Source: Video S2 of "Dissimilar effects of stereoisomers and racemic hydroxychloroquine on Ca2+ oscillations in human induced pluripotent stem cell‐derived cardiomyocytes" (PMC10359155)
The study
The authors separate the two mirror-image forms of hydroxychloroquine (HCQ), a drug linked to heart rhythm problems, and compare them with the racemic mixture on human iPSC-derived cardiomyocytes (iCell), mainly by recording calcium with a fluorescent dye in a plate reader.

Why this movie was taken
To view the mechanical activity of the cells directly, alongside the calcium recordings. It is a single greyscale view, apparently transmitted light, with no colour marker. Printed labels divide it: it opens with "Control recording" and ends with "At 15 min after application"; there may be other labelled parts between. The compound is probably racemic HCQ at 400 µM (0.4 mM); the text mentions 5 min of exposure for this video, so the match is not certain. The text's file name gives 4x playback speed. Frame interval and scale are not given.

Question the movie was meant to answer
How does the contractile movement of the cardiomyocytes compare before and after the compound is applied?

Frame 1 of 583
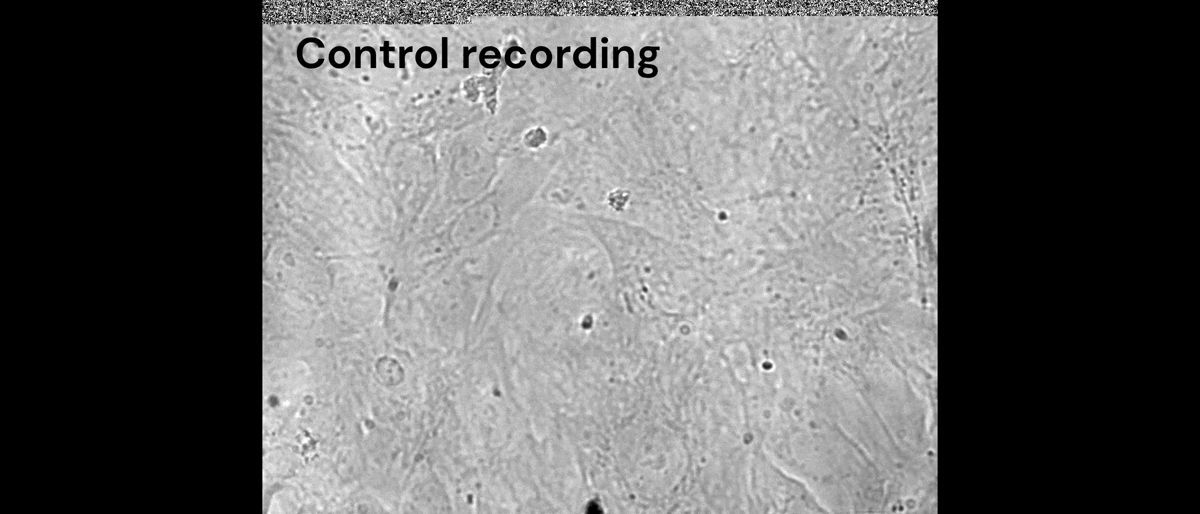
These human iPSC-derived cardiomyocytes form a thin sheet that, in culture, normally beats without a pacemaker or nerve. In such cells, spontaneous depolarisation opens sodium and L-type calcium channels, the entering calcium releases more from the sarcoplasmic reticulum, and calcium binding to troponin lets myosin pull on actin. Gap junctions pass the action potential between neighbours, so a coupled sheet shortens almost together, then relaxes as SERCA and the sodium-calcium exchanger clear calcium and potassium currents such as hERG repolarise the membrane. Hydroxychloroquine is known to block several cardiac currents, so the drug could alter the rate, strength or regularity of beating. Motion reports the final output of that chain.

The cells are now untreated. They are spread flat and confluent, with borders hard to trace, and a few pale nuclei containing darker nucleoli are visible. Long parallel ridges in some cells are probably cytoskeletal bundles or cell edges; sarcomere striations are not resolved. Dark granules line up along one elongated cell, perhaps vesicles or lipid droplets, and the few compact, refractile bodies are probably dead cells or debris. One frame cannot show whether the sheet is contracted or relaxed; granules and nuclei will serve as natural markers of each beat.

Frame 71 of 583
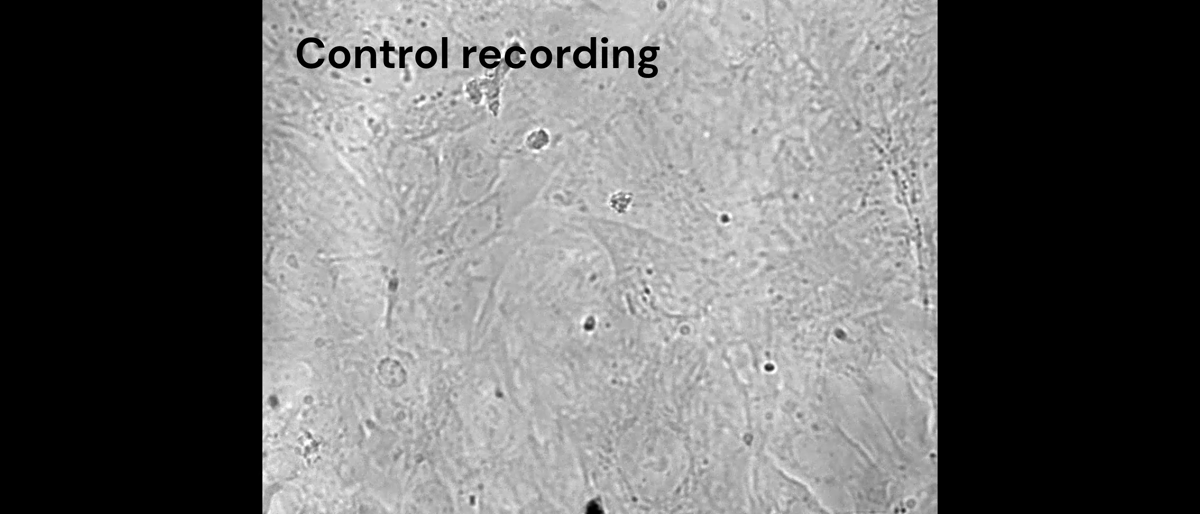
The untreated sheet beats spontaneously and regularly. It is already contracted in the opening images, lengthens within about nine frames, and then starts new contractions near frames 22, 45 and 66, one every 22 frames or so; the end of this interval falls late in the third. Each beat shortens within about three frames, holds briefly, and lengthens over five or six with a slow tail. That asymmetry is expected when calcium release is abrupt and its clearance by SERCA and the sodium-calcium exchanger is slower.

Neighbouring areas move by different amounts and in different directions, but on almost one shared time course, as gap-junction coupling would produce. The upper end of the curved central border moves strongly and looks rounder and softer when contracted, while nuclei are carried passively. Even the largest local shifts are a small fraction of a nuclear length, probably because flat, attached cells pull against a stiff substrate.

A slow, steady drift also carries all cells together and is separate from the beats. A few dark bodies do not move at all, so they are probably outside the cell layer and cannot mark beats. Without a frame interval, the rhythm cannot be turned into beats per minute.

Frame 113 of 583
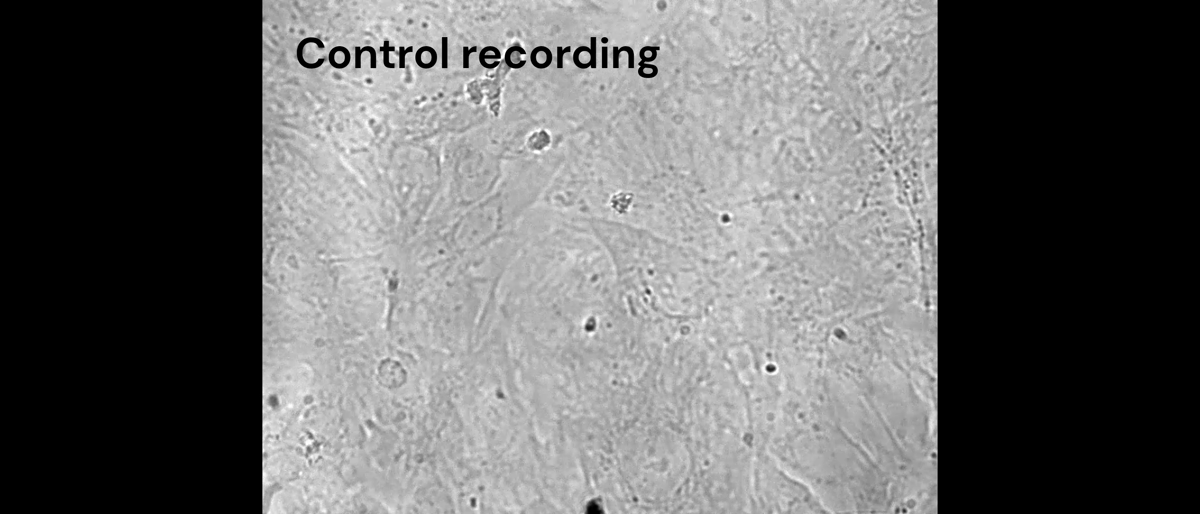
The untreated sheet keeps its regular rhythm through this interval. It lengthens from the previous contraction by about frame 75, completes a further beat that starts near frame 88 and is mostly over by 97, and begins the next at frame 111, so that the cells are close to full shortening at the end. The interval between beats is still about 22 frames and each beat reaches the same displacement, so pacemaking and contractile strength look steady.

The return after each beat fits relaxation: once calcium leaves the cytosol, cross-bridges detach and the stretched cytoskeleton and matrix attachments pull each cell back to its resting shape. Areas around the curved border, the oval nucleus and the attached bodies move together in time though not in direction, as expected of coupled cells tugging on one another. The slow drift continues underneath and does not follow the beat. A steady rhythm like this is the baseline against which any drug effect should be judged.

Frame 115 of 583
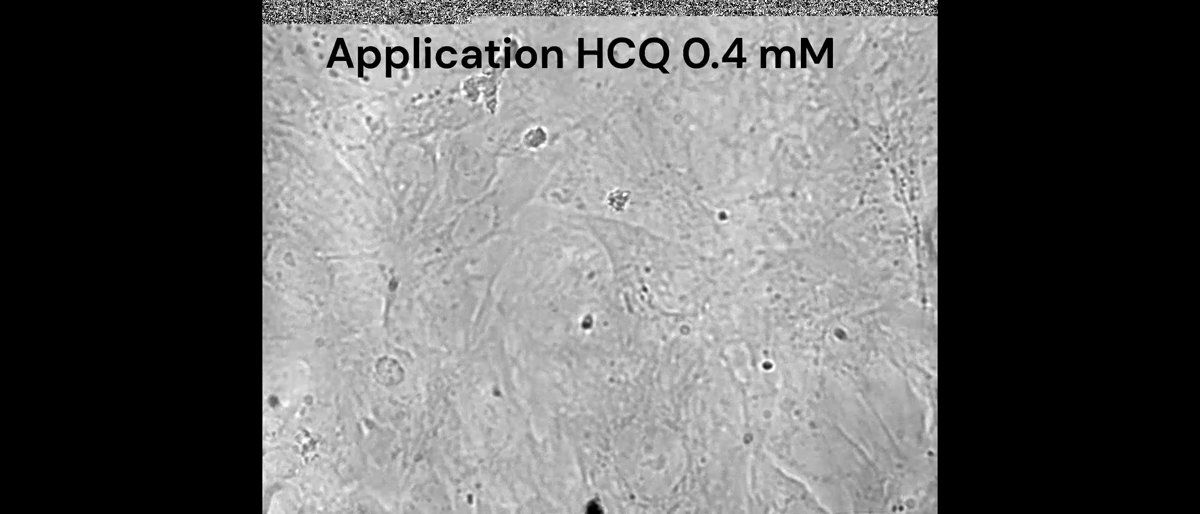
The label now reads HCQ 0.4 mM, which gives the dose, though not whether the compound is racemic, but the cells shown are the untreated ones again. The sheet returns to the contracted shape and position of the first frame, and even the random noise band along the top of the image is nearly identical. A fresh recording would not reproduce that, so the control recording has probably been restarted here. The common shift of nuclei, curved border and attached bodies is therefore the earlier drift being reset, not a nudge of the dish or a cellular response.

This concentration is far above therapeutic blood levels (low micromolar). In other work, HCQ already reduces the pacemaker, L-type calcium and rapid delayed rectifier currents of guinea-pig pacemaker cells at 3 µM (PMC4689153). Block could slow spontaneous firing, prolong repolarisation or weaken contraction. None of that can be judged from images that repeat the untreated recording.

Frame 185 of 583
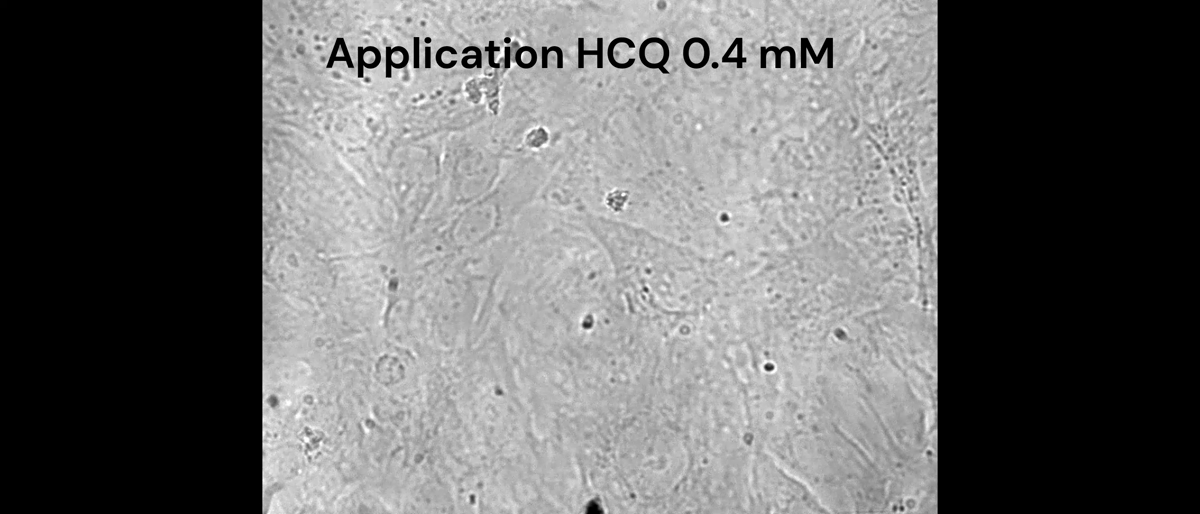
The sheet goes through the tail of one contraction and one complete beat, but these are the untreated beats replayed, so they do not show contraction persisting under HCQ. The cells lengthen by about frame 127, rest, shorten again from frame 157, and are back at rest before the end. Shapes, drift and fine texture follow the start of the control recording image by image at half its speed. That is why the pause between contractions looks twice as long: it is replay speed, not slowed pacemaking, and the beats reach the same displacement as in control.

The unequal movements of attached bodies and of the curved border are real pull from shortening sarcomeres, with full recovery each time. The granule row, nuclei and cell borders stay intact, as they would in cells that have not yet met the drug. This labelled part therefore adds detail about the control beat and nothing about how fast HCQ reaches its channels.

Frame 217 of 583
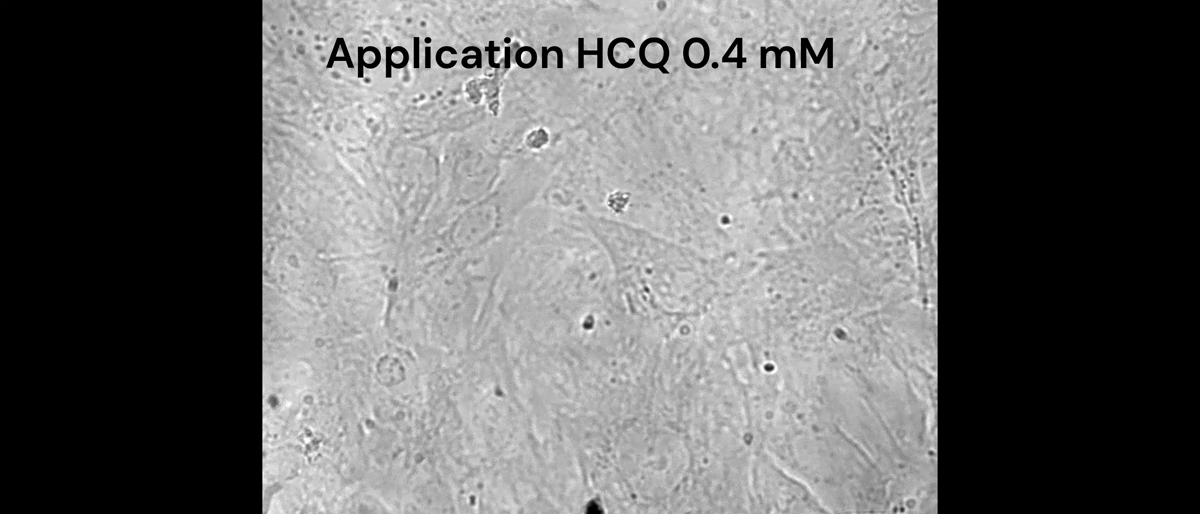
The sheet makes one full contraction near the end of this interval, as strong as those in control. The cells rest until frame 201, shorten from frame 202, hold through about frame 213, and are more than halfway back to resting length at the end. The granular cluster, the round dark body and the upper end of the curved border shift unequally and begin to return together in time, as cells joined by junctions do when one action potential sweeps the sheet.

These images still repeat the control recording at half speed. The longer contraction is therefore not slow relaxation or a prolonged action potential, and the undiminished strength does not mean that the cells resist HCQ. Cells remain spread and attached, but this is the untreated state seen again.

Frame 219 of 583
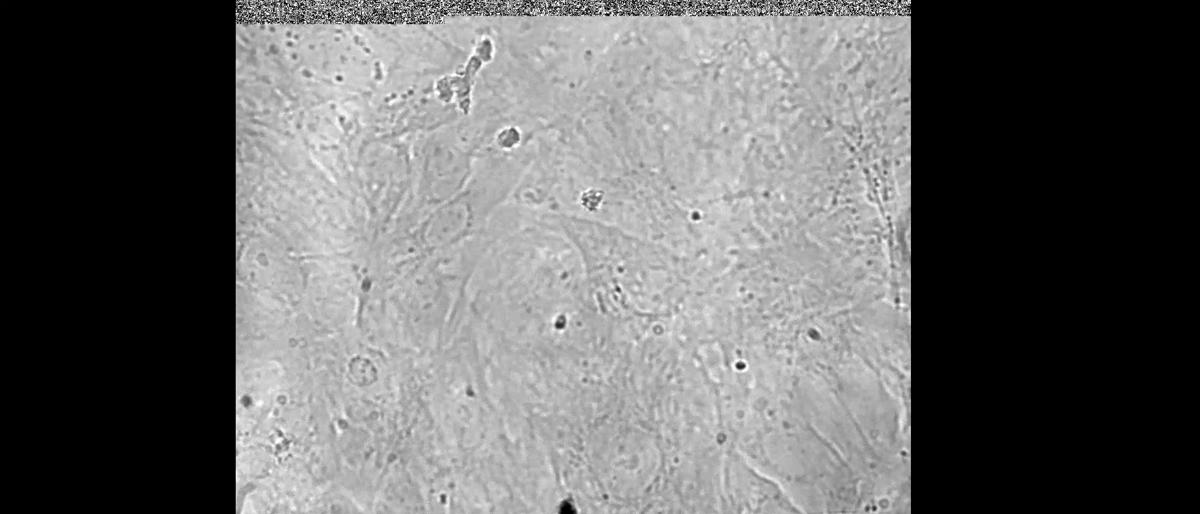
The sheet jumps from nearly relaxed to fully contracted across a cut, so this is not a contraction unfolding in the cells. As the HCQ label disappears the image window shifts, and the cells reappear in the shortened shape of the control recording's opening, with the top noise band largely the same. Once the window shift is discounted, the unequal offsets of the dark bodies and the speckled nucleus are the ordinary difference between the two phases of a beat.

The control recording has probably been started once more. There is then no gap of extra drug exposure to interpret, and no slow rearrangement. The contracted cells are spread and joined, and a shortened shape at the start of the recording is a normal beat, not contracture.

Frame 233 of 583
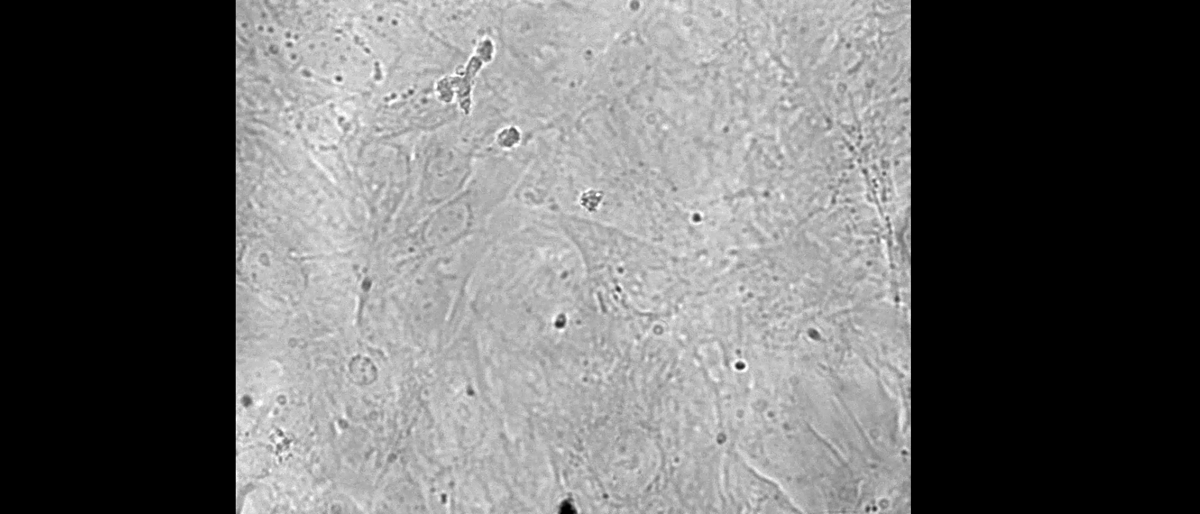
The sheet holds a strong contraction for most of this interval and starts to lengthen at its end. The cells stay near full shortening until frame 231. At frame 232 the dark body near the granular cluster, the speckled nucleus and the dark body below the curved border shift unequally back toward their resting places, with about three quarters of the shortening left. This is relaxation: calcium is being cleared and cross-bridges are letting go.

The hold looks long because the control recording is now replayed about four and a half times more slowly than at first, each camera image staying on for six or seven frames. It is therefore not evidence of slow repolarisation or slow calcium clearance under a channel blocker. The shortening equals that of control beats, as it must if these are the same beats.

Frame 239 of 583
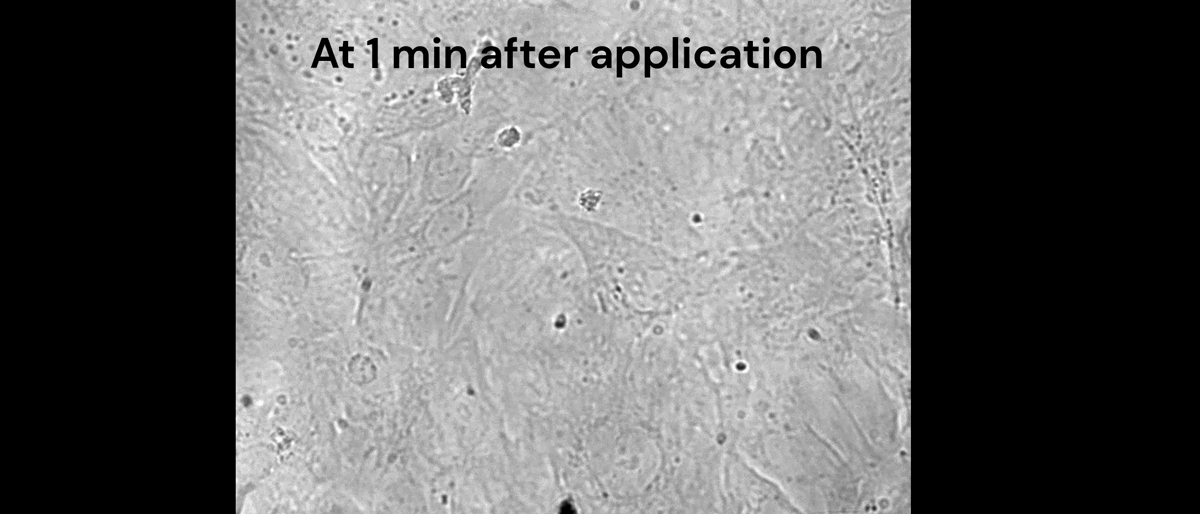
The sheet goes on relaxing from a full-strength contraction. By frame 238 the cells have given up most of their remaining shortening, and the granular cluster moves relative to the curved border while the border regains its straighter, more angular resting outline. The one-minute label comes up just afterwards and coincides with no cellular change.

The images still follow the slowed control recording, so the label's time does not apply to these cells. HCQ is a weak base: its small uncharged fraction crosses membranes, and some channel block, including of hERG, is thought to occur from the cytosolic side. A minute might allow only partial block, but that cannot be tested on untreated images. The relaxation here shows normal recovery, with cells spread and joined.

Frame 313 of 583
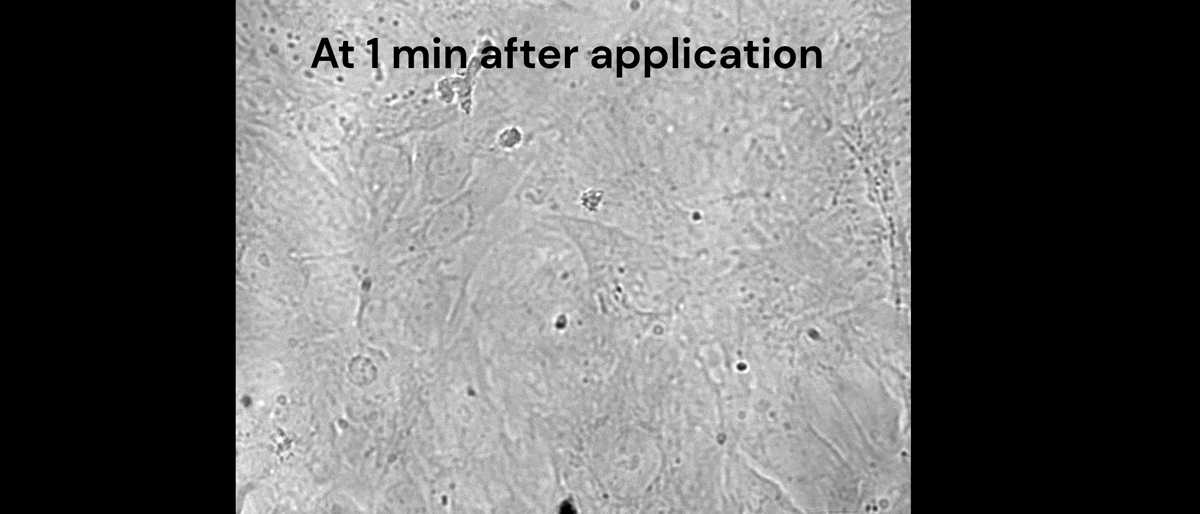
The sheet finishes relaxing, rests, and starts another full contraction at the very end. The cells lose their last shortening by about frame 258, stay at one length through frame 311, and at frame 312 shorten by roughly 60% of a beat in a single step. The granular cluster, the dark body on its right and the speckled nucleus then shift in different directions, as sarcomeres pull between attachments.

The long quiet stretch is mainly slow replay: the images are those between the first two contractions of the control recording, each held for six or seven frames. It does not indicate slowed pacemaking or prolonged repolarisation at one minute in HCQ, and the new contraction does not show firing surviving partial channel block. The granule row stays continuous and the cells remain spread, as in untreated beats.

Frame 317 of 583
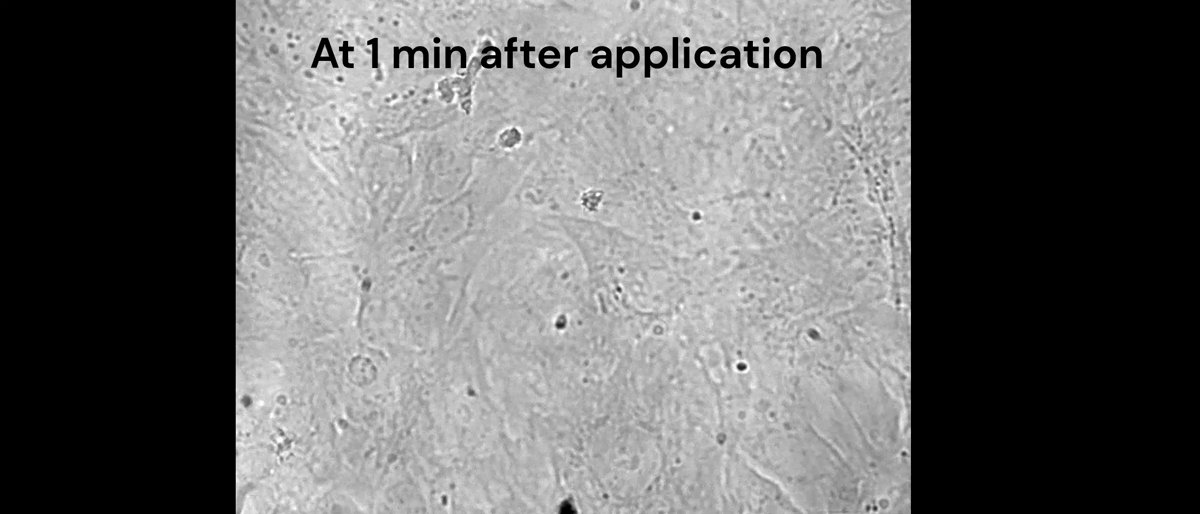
The sheet is caught partway through shortening, and a single image of it is held for these few frames. The cells keep the positions they took at the last shift, about 60% of the way to full contraction, so the speckled nucleus, oval nucleus, granular cluster and dark bodies appear still. This is neither sustained shortening nor rest between beats, because no new camera image is shown.

Fine texture inside the central cell becomes slightly clearer while nothing moves, probably through image processing. Stillness of this kind therefore says nothing about repolarisation, calcium clearance or firing, with or without HCQ.

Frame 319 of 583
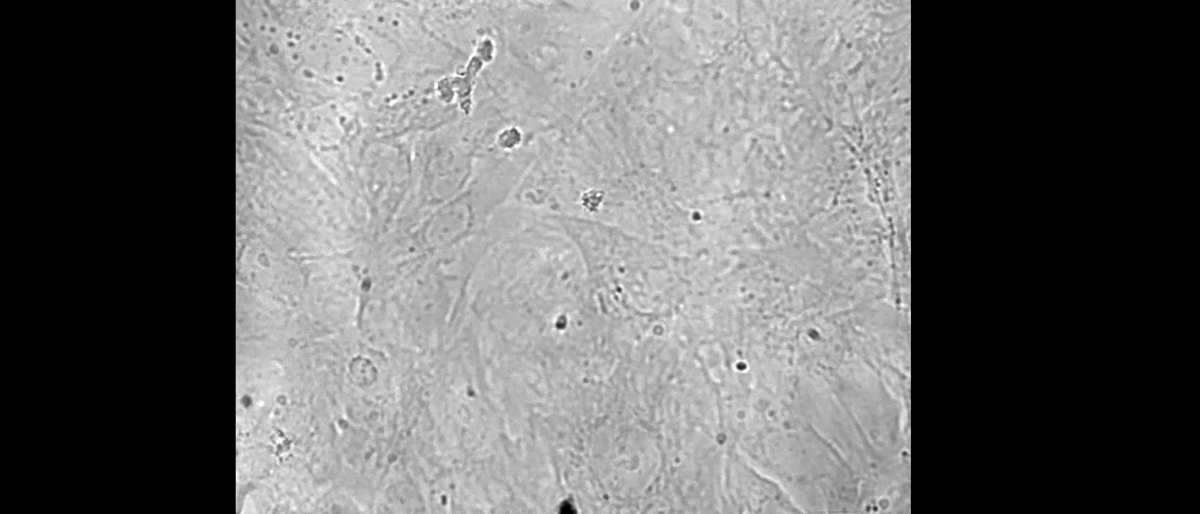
The sheet goes on contracting as the one-minute label disappears. At frame 318 the cells move from about 60% to nearly full shortening, and the granular cluster, the dark body to its right and the curved border's upper end shift again in the directions of the previous step. Myosin is still pulling, and the areas advance together as in earlier beats.

No jump of the whole field accompanies the label's loss, so no cut is evident. This is the next image of the slowed control recording, and the one-minute exposure time does not apply to it. The upper-left cells, now uncovered, are spread, with a curved row of granules around a pale area that could be a nucleus and its surroundings. Those granules therefore belong to the untreated cells.

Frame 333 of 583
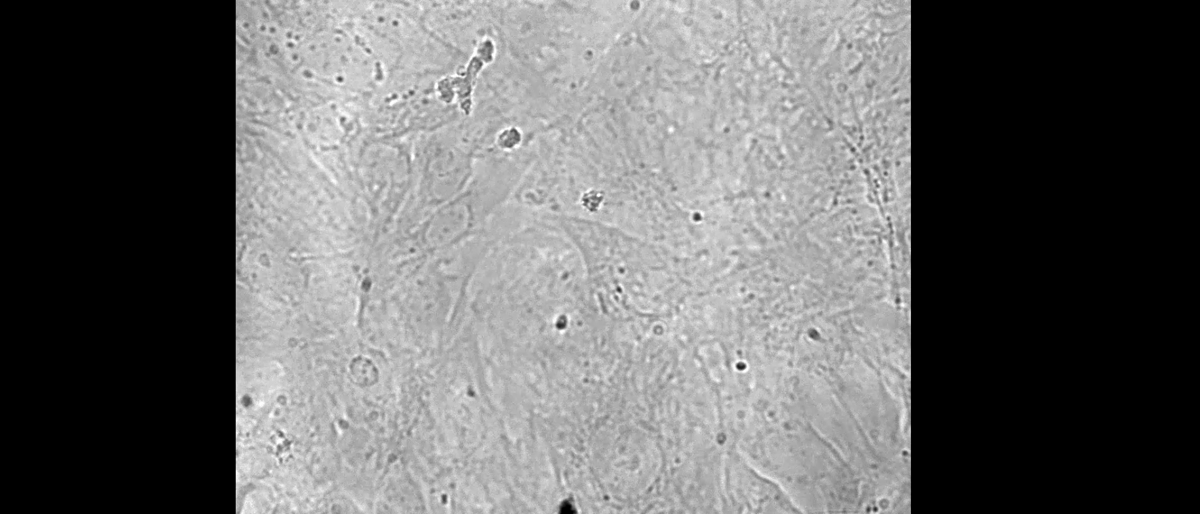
The sheet is contracted for this whole interval. The cells gain the last of their shortening at frame 325, hold it, and at frame 332 give back a little, the first step of relaxation. The folds below the central cell change their curve at that step while most markers shift barely at all, which fits slight lengthening rather than the start of a beat.

The interval looks quiet because it is the plateau of a contraction, shown as only a few slowly replayed control images. During such a plateau calcium stays bound to troponin and cross-bridges keep cycling; relaxation waits for calcium clearance. The apparent length of the plateau reflects replay speed and gives no measure of slowed relaxation under HCQ. Cells remain spread and joined.

